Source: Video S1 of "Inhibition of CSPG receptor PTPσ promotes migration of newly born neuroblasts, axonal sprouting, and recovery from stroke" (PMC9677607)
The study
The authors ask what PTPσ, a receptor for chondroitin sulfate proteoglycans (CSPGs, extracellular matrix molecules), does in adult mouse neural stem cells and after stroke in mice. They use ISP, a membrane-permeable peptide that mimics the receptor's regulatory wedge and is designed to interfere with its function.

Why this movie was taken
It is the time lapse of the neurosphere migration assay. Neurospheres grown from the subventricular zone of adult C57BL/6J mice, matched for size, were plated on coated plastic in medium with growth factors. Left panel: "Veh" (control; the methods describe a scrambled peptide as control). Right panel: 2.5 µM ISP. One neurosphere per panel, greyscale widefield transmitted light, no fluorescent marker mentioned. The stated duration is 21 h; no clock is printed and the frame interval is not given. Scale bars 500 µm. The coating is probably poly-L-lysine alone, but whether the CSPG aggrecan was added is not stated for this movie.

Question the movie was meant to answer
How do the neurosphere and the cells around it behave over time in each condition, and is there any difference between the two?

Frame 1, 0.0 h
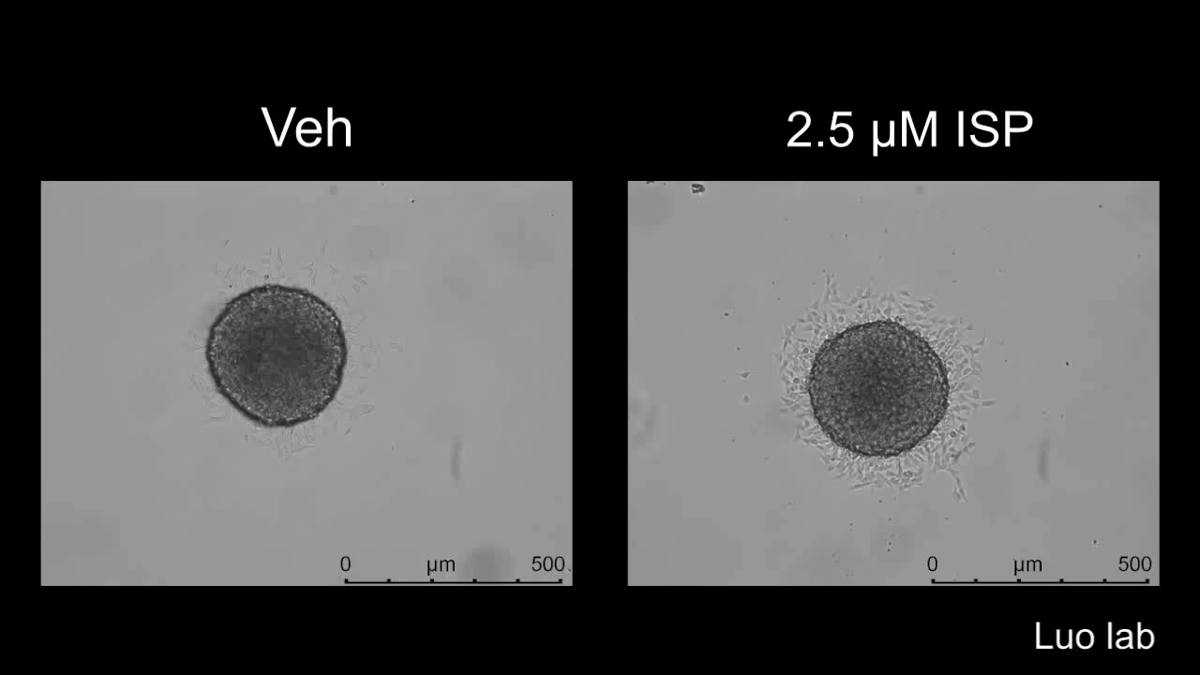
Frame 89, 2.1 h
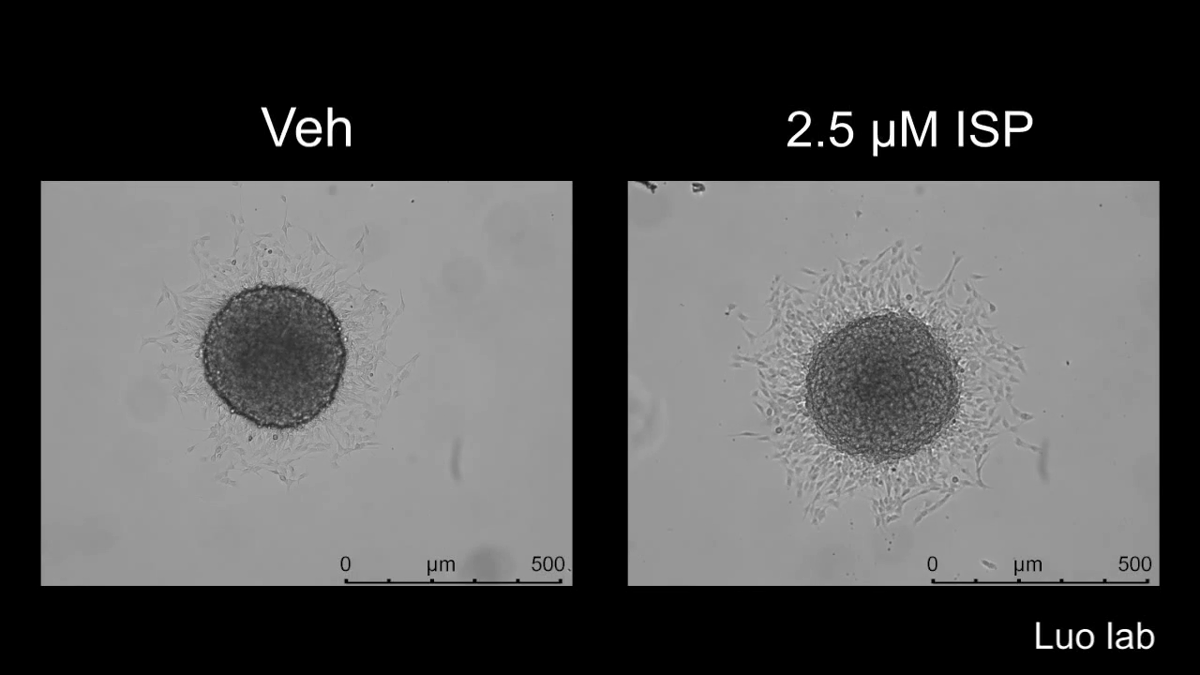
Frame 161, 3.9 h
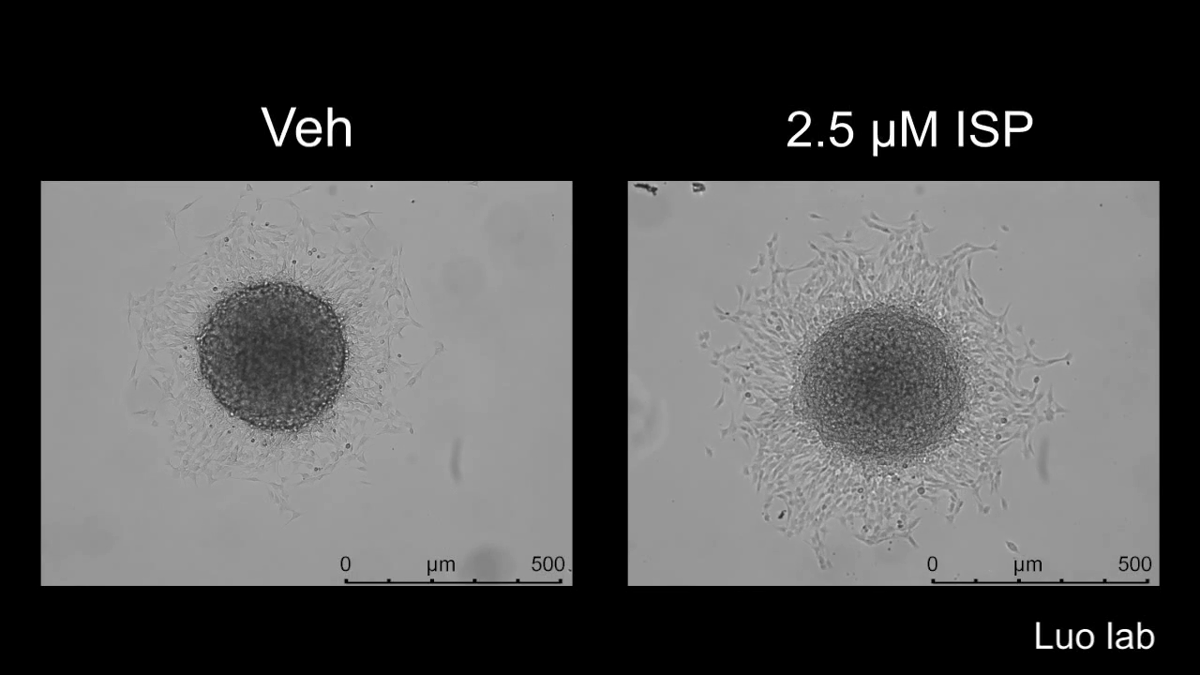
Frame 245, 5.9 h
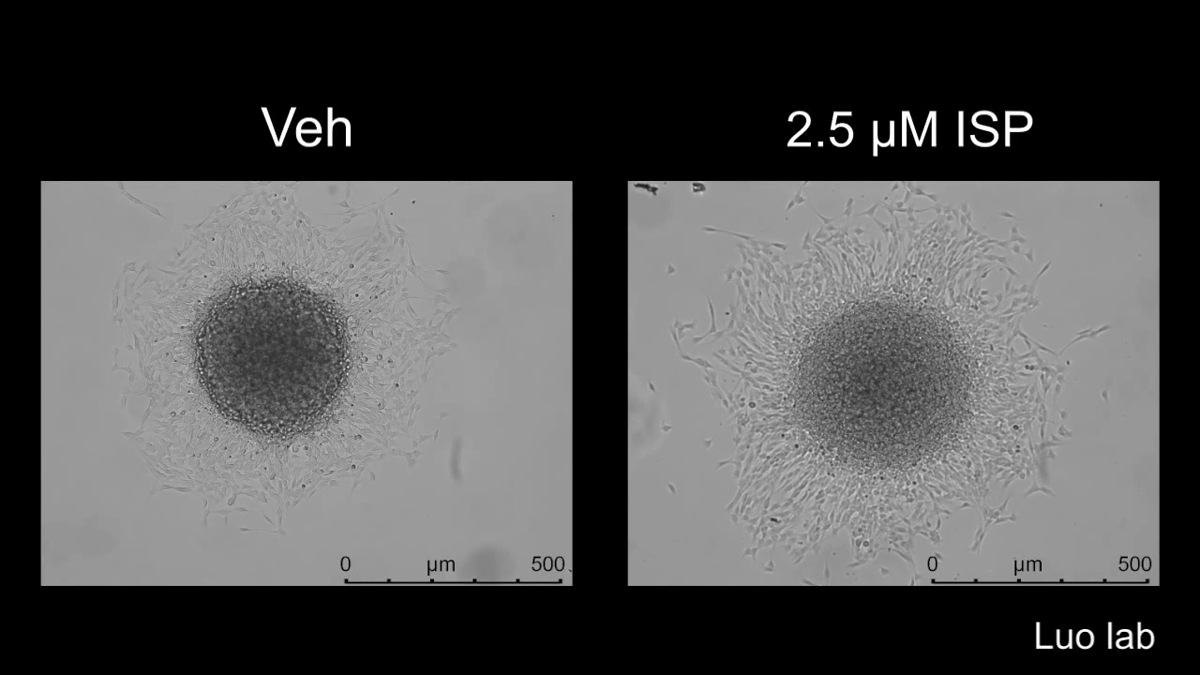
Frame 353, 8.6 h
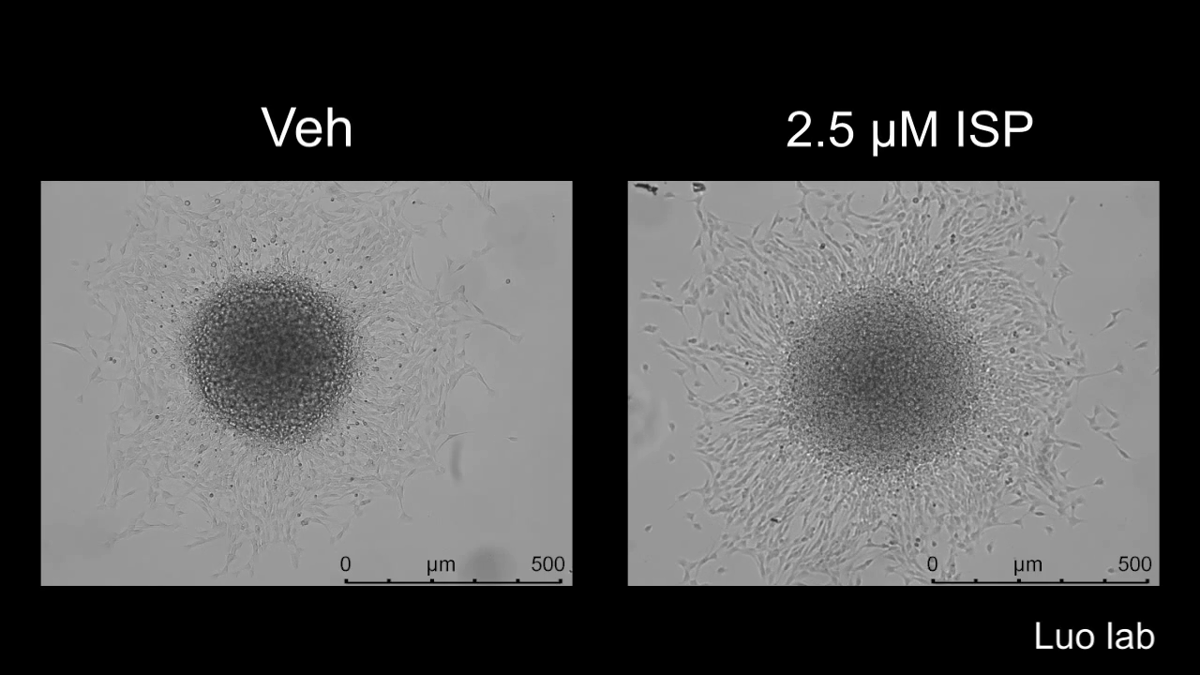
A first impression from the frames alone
ISP more than doubles the peak slumping rate, although both spheres widen from the start. Seen: both spheres start near 320 µm and both are already wider by 2.1 h. The ISP sphere then widens at up to about 19 µm/h, while the control stays at roughly 5-8 µm/h through 11 h (from the widths in the notes). Inference: a pure delay would give the control a lag and then the same peak rate, but it shows neither. In physical terms the balance between sphere cohesion and substrate adhesion looks shifted, as when a droplet wets a surface more strongly. This is a more specific phenotype than faster migration, and front speeds differ little after the first 2 h. One sphere per condition and a blurred late ISP edge limit the claim.

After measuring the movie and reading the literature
Peptide-treated stem-cell ball flattened sooner and faster
In a single pair of mouse neural stem-cell balls, the one given the PTPσ-targeting peptide began to flatten more than an hour earlier and reached a widening rate about 1.5 to 2 times the control's; with one ball per treatment, the cause is untested.

The limit comes first: one ISP sphere and one control sphere, with no other movie. Replicates, sphere height, adhesion, cohesion and knockout time courses could not be tested, so neither ISP as cause nor a wetting mechanism is established.

A ball of neural stem cells on a coated dish attaches, sends cells outward and flattens. The first reader proposed that ISP more than doubles the flattening rate, that neither sphere lags, and that this means altered cohesion and adhesion.

A rate difference is present in this pair. Peak widening is faster with ISP by 10 of 10 width definitions, at 1.5 to 2.0 times; only 1 of 10 reaches double. The quoted 19 µm/h belongs to the soft outer edge, where the control reaches 12. Artificial blur inflates that edge but shrinks half-maximum width, so defocus cannot produce the half-maximum gap of 11.4 against 5.7 µm/h.

The no-lag claim is wrong. The control widened about 1% in 1.9 h and then sped up; it reached 2% at 1.85-2.44 h, against 0.83-0.97 h for ISP. Lag is not the whole story: aligned to onset, ISP is faster over the next 3 h by 9 of 10 definitions. The tenth, a dark inner contour, goes the other way.

Fronts advanced at similar speed after 2 h (27.7 and 24.4 µm/h), while the ISP core widened 1.4-1.95 times more per micrometre of front advance, by 4 of 4 definitions. This is the best hint that flattening differs partly from migration.

Several results weaken that reading. A control on a slower clock fits half-maximum width nearly as well (1.6 against 0.8 µm error), and at one contour (OD 0.25) delay explains more than amplitude. Core width against front radius overlaps over much of its range. The control widens faster from 8 to 11 h by most definitions. After 20 h, ISP is wider, equal or narrower depending on the definition. The spheres already differed in halo and density at frame 1.

The source paper plots only the 21 h migration index for ISP and Ptprs knockouts. Its end-point images are mixed: pale ISP cores on aggrecan, but compact or similar cores without it. Fig 1 and Fig S1 do not show spreading.

Chondroitinase was already known to make precursor spheres flatten, attach and spread, reversibly by echistatin (PMC2773784). What is left is a core-widening time course with ISP in one pair: a modest new case, awaiting replicates aligned to attachment.

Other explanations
1. Sphere-to-sphere variation or different stage at the first frame (about 50% as main cause). For: one sphere each; ISP already had a larger halo and lower OD. Against: the paper's pooled migration data go the same way (Fig 2F), but they are not core width.

2. Uniformly slower control clock (about 30%, overlaps with 1). For: 0.4x stretch fits half-max to 1.6 µm. Against: later front speeds differ only about 14%.

3. Pure delay (below 10%). For: a real control lag; at OD 0.25 delay beats an amplitude change. Against: half-max residual 9.4 µm; after onset alignment ISP remains faster over 3 h by 9 of 10 definitions.

4. Defocus or edge softening (below 10% for the whole effect, likely for part of the 19 µm/h). For: blur raises the 80% width. Against: it lowers half-max width, and halo cells stay sharp by eye. A direct focus check on specks was uninformative.

5. Cells crowding at the sphere foot counted as sphere (20-30% contribution). For: denser ISP halo, highest rate at the outer contour, and the dark inner contours recede. Against: half-max width and central OD also differ early.

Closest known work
NEAREST, opened in passages: PMC2773784. Chondroitinase ABC made rat embryonic neural precursor spheres turn flat, attach (72% vs 1%) and spread outward; echistatin reversed it. Same: relieving CSPG drives sphere attachment and spreading. Different: enzyme, untreated plastic, rat embryo, no core-width curve. LEFT AS NEW: a time course of core widening with a PTPσ-targeting peptide, in one pair of spheres.

Also opened in passages:
PMC5842503: CS impairs adult SVZ stem-cell migration and spreading through ROCK; it cites Dyck et al. that LAR/RPTPσ knockdown increases stem-cell attachment and spreading on CSPG (not found or opened). Cells, not sphere shape.
PMC6175851: ISP raises MMP-2 and migration of oligodendrocyte progenitors; no sphere shape.
PMC5303286: MEK inhibition lowers glioblastoma spheroid dispersal velocity and raises substrate attachment, and cohesion at high fibronectin. Stronger attachment went with slower dispersal there, which does not favour a simple 'more adhesion, faster spreading' account.
PMC11696905: EpCAM/Trop2 tune MCF7 spheroid wetting; same framework, different molecules.

Seen only in search results: PMC12442610, PMC1570144, PMC3184095.

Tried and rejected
Steepest-gradient edge: too noisy after about 5 h. Front tracking saturates at 438 µm, so only earlier data were used. Speck-sharpness focus check: specks not separable from passing cells, scale-bar labels and frame borders; uninformative. Integrated OD as cell mass: unknown gamma and halo, not used. High OD contours (0.30-0.35): recede as the ISP centre lightens, so poor sphere widths, but their contrary results are reported. My first draft said the spheres end equally wide; withdrawn, because this holds only for some definitions.

